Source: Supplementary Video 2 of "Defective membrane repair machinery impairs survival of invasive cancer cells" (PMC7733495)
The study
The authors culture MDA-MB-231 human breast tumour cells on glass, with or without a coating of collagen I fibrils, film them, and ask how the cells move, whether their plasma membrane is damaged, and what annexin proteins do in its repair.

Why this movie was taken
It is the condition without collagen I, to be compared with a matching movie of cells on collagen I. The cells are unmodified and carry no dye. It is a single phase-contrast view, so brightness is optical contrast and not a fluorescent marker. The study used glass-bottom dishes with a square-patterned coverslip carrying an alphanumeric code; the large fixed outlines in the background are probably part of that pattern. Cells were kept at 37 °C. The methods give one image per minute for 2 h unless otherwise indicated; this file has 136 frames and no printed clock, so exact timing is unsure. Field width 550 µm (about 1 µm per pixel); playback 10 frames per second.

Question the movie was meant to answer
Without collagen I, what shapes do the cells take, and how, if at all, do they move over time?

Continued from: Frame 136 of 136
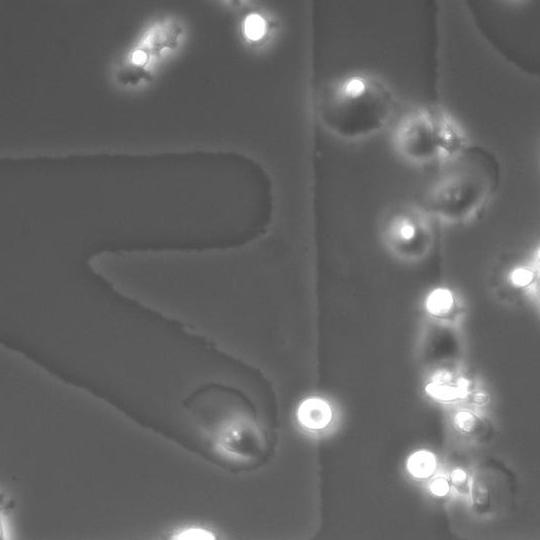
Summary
Without collagen I, these MDA-MB-231 cells behave as if actin-driven spreading competes with cortical contraction on weak adhesions, although neither actin nor myosin is visualised. At first many cells are round, some in a loosely anchored chain that swings by frame 13 and whose foothold passes from one end cell to the other around frames 43–49. One cell is a 130 µm spindle, and others spread without a lasting front. Between frames 37 and 49 the spindle's tail recoils in steps; the shortened cell then crawls as a fan (frames 53–107). The spread cell beside it breaks symmetry by frame 74, becomes a half-moon, stalls near frame 102 and repolarises by frame 131. A cell entering at the bottom edge crawls steadily from about frame 74 to the end, its front advancing roughly 110 µm. The lone cell spreads repeatedly, crawls briefly (frames 94–102), then rounds. One round cell divides at frames 120–123. The former spindle rounds at frame 120 and respreads by frame 136. At the stated one image per minute, frame numbers approximate minutes, but the interval is unconfirmed.

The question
Without collagen I, the cells are mostly round, disc-like or fan-shaped, with broad lamellae; only one long spindle appears, and it is lost by frame 49. Most remain nearly in place, ruffling, spreading and rounding. A few crawl with a wide smooth front and a retracting rear, changing direction or stopping. Frames 1 and 37 show the range of shapes, 62–94 the onset of crawling, 112–136 persistence in one cell and reversal in others. The movie answers clearly for shape and partly for movement: cells are few, the interval is uncertain, some rounded cells may drift, and at least one was in mitosis. In the matching collagen I movie many cells are elongated spindles with long processes, so the shape difference is plain by eye, but this movie cannot show collagen's effect or membrane damage on its own.

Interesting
First, tail release precedes the spindle's change to a crawling fan (frames 43–62). Losing rear adhesions may free tension or membrane for the front. The sequence is clear, its cause uncertain; cutting one tail with a laser, with and without a myosin inhibitor, while imaging actin and adhesions would test it.

Second, contact with a neighbour does not have one consistent effect on protrusion. The half-moon's edge advances more than 20 µm while the former spindle is pressed beside it (frames 101–114) and only a few micrometres once that cell rounds away, whereas the top-pair disc widens as its neighbour withdraws (frames 131–136). Confidence in the movements is moderate and in any rule low; comparing edge speed before and after many contacts and separations, or removing a neighbour, would test it.

Third, the lone cell travels tens of micrometres while round and lamella-free (frames 105–119). It moves about 14 µm in one step while smooth (105–106), then travels with bulges coming and going, and stops as its outline becomes smooth at frame 119. This could be bleb-assisted movement or loosely tethered drift. The displacement is clear, but the mechanism is a low-confidence guess. Faster imaging of cortex and membrane, with beads to report flow and a myosin inhibitor, would separate them.

